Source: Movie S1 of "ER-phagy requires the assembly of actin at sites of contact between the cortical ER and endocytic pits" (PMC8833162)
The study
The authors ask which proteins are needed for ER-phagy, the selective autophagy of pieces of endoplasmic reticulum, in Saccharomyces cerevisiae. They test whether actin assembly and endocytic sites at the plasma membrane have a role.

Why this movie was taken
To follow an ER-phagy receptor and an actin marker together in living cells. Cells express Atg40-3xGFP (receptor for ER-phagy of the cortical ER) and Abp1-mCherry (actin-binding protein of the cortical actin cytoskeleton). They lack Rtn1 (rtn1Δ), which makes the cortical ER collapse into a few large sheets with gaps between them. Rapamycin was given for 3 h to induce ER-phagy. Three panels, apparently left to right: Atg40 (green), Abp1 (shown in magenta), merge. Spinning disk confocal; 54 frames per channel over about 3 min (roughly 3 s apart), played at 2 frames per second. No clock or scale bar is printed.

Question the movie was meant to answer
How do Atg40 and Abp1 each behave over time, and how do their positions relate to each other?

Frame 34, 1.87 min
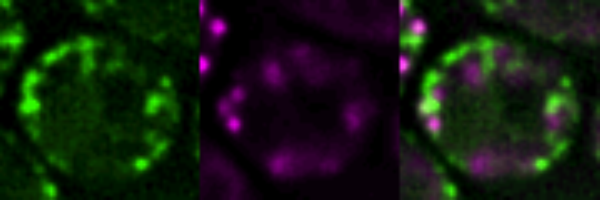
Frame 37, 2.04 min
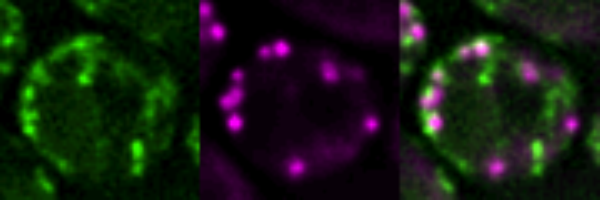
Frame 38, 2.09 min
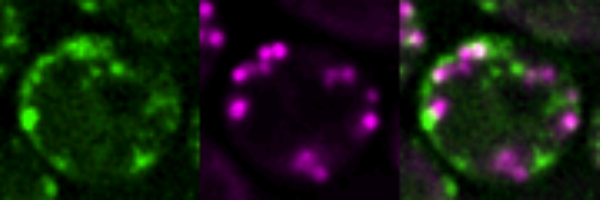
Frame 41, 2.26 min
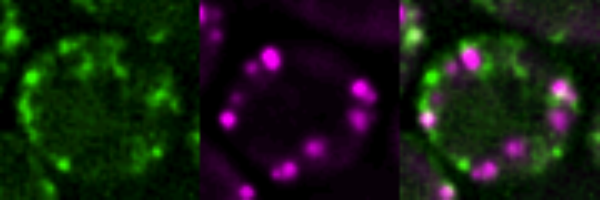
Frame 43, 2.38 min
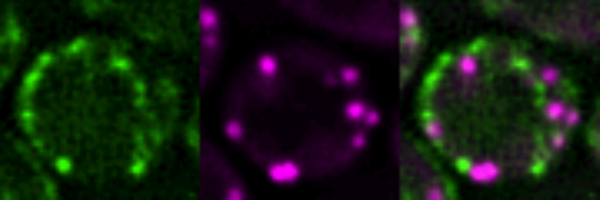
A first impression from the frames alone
One stretch of cortical ER re-forms an Atg40 focus in nearly the same place for over a minute and is visited by several actin patches. Seen: at 1.75-1.92, 2.09, 2.21, 2.32, 2.72-2.77 and 2.89 min a bright Atg40 focus or thick stretch returns to almost the same cortical position. It thins or beads in between (2.04, 2.26, 2.38 min). Separate Abp1 patches brighten over or beside it, then dim or slip inward. None carries obvious Atg40 with it. Inference: tracked frame by frame, these foci look short-lived, but the site persists. This could be a committed ER-phagy site, or an ER-PM contact, that needs or tolerates several actin rounds, rather than many unrelated condensations. It would qualify the summary's view that few foci last, and it was not arrowed. A plain alternative is a patch of dense ER anchored to the plasma membrane that fluctuates in and out of focus.

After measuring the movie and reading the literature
Bright cortical ER stretch persists while actin passes
In the one yeast cell filmed, one stretch of cell-edge ER stays rich in the ER-recycling receptor Atg40 for about a minute while several short-lived actin patches pass, but its bright spots return to one exact place no more often than chance allows, and nothing shows that actin acts on it.

The finding asks whether one stretch of cortical ER, visited by several actin patches, is a committed ER-phagy site. The decisive tests, an autophagy marker and a general ER marker at the site, cannot be run on this movie. The test that can be run, recurrence against shuffled positions, came out against the strong form: allowing for choice of site and time window, focus recurrence is no better than chance (p 0.12-0.82). All of this is one site in one cell.

What is seen is milder. After correcting slow drift, Atg40 at 174 degrees averages 1.9 times the sheet median in frames 32-52, above 1.5 times in 16 of 21 frames. This brightness survives the corrected null in most versions (p <0.002 to 0.06). The peak wanders by 0.16 um and a focus is always present nearby, so this is a flickering stretch rather than a spot that re-forms. Two other positions are more persistent over the whole movie. Scs2 foci in Movie S2, a positive control, are far more fixed, though that movie has focus-like jumps.

Three to five Abp1 tracks pass in the window, against a perimeter mean of 1.1-1.6, and Abp1 is near in 76% of frames, against 19-43% at five other persistent positions. So actin is busy here. Whether it acts on the ER is untested. Within the window Atg40 is slightly higher with Abp1 (r = 0.39), but over the whole movie the correlation is 0.12, inside the null, and 19 arrivals on the sheet leave Atg40 unchanged at 10 of 11 lags.

The best reading (inferred, about 0.7) is a lasting Atg40-rich ER domain with local fluctuation beside ordinary endocytic turnover. The source's sheet-edge account may apply but is not shown: the peak lies about 0.75 um inside the measured end and does not follow it. A contact-site anchor and local z-movement remain open; whole-field focus change is unlikely.

The source already reports that Atg40 moves only locally while Abp1 is much more dynamic, and expects few endocytic events to carry ER. Fig. 6B stops at 36 s and does not show this site. Published work on Atg40 assembly with Atg8 (PMC7335187) names the missing test. What is left as new is a visit count at one lasting stretch in one cell, which is of low interest.

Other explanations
(1) Committed ER-phagy site needing several actin rounds: about 0.04. For: Abp1 occupancy is the highest of the six persistent positions compared (76%), and Atg40 is slightly higher with Abp1 than without in frames 32-52 (1.86, n = 17 v 1.68, n = 4; r = 0.39). Against: over the whole movie that correlation is 0.12, inside the time-shift null -0.26 to 0.33; 19 Abp1 arrivals on the sheet leave Atg40 within null except one of 11 lags. The needed Atg8/Atg11/Atg1 test cannot be run. 
(2) Chance recurrence of short-lived foci: about 0.35 for the focus positions (corrected p 0.12-0.82), but only about 0.1 for the stretch's mean brightness (corrected p up to 0.06). 
(3) ER-PM contact of Scs2 type as the cause of persistence: about 0.25, compatible with the best explanation. For: Atg40 and Scs2 puncta tend to colocalise (Fig. 6A). Against: Scs2 foci are far more fixed; Atg40 edge placement does not need Scs2/Scs22. 
(4) Focus or z-movement: about 0.15. Whole-field wobble is unlikely: sheet total CV 10% v 22% at the site, and no positive co-variation with other positions (r = 0.05, -0.39, 0.00). Local z-movement cannot be excluded in one plane.

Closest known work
PMC8833162 (opened; source, nearest): same - Atg40 local and lasting, Abp1 transient; differs - no measurement of repeated visits. PMC7335187 (opened in passages): Atg40 puncta brighten together with Atg8 in 21 of 22 assembly events; differs - no actin; it supplies the marker missing here. PMC3322162 (opened in passages): plasma-membrane domains differ in cortical-ER persistence and endocytosis starts outside ER-covered zones; differs - no Atg40, not rtn1-delta. Source ref. 35 (Encinar del Dedo; endocytic pits at the ER rim) was not found in the search and is known only through the source. Searches for repeated actin events at one yeast site gave no direct match in titles or abstracts. Left as new: only the count of 3-5 Abp1 tracks at one lasting Atg40 stretch in one cell.

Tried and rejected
Fixed-point recurrence: not significant after correcting for site and window; whole-movie occupancy within 160-256 degrees peaks at 250 degrees, p 0.09-0.53. Before frame 32 the block-shuffled intensity test is null (p 0.15-0.69), so persistence is shown only for the late window. Drift as the cause: brightness survives correction. Whole-field focus wobble in S1: not supported. Peak tracking the sheet end: r = -0.06 with a noisy edge measure. Abp1 arrival changing Atg40: 1 of 11 lags outside null, at +6 frames (1.20 v 1.17); zero-lag r = 0.044 inside null. My first draft said about 10 of 19 Scs2 spots had 0-1 Abp1 tracks; the recount is 14 of 19.

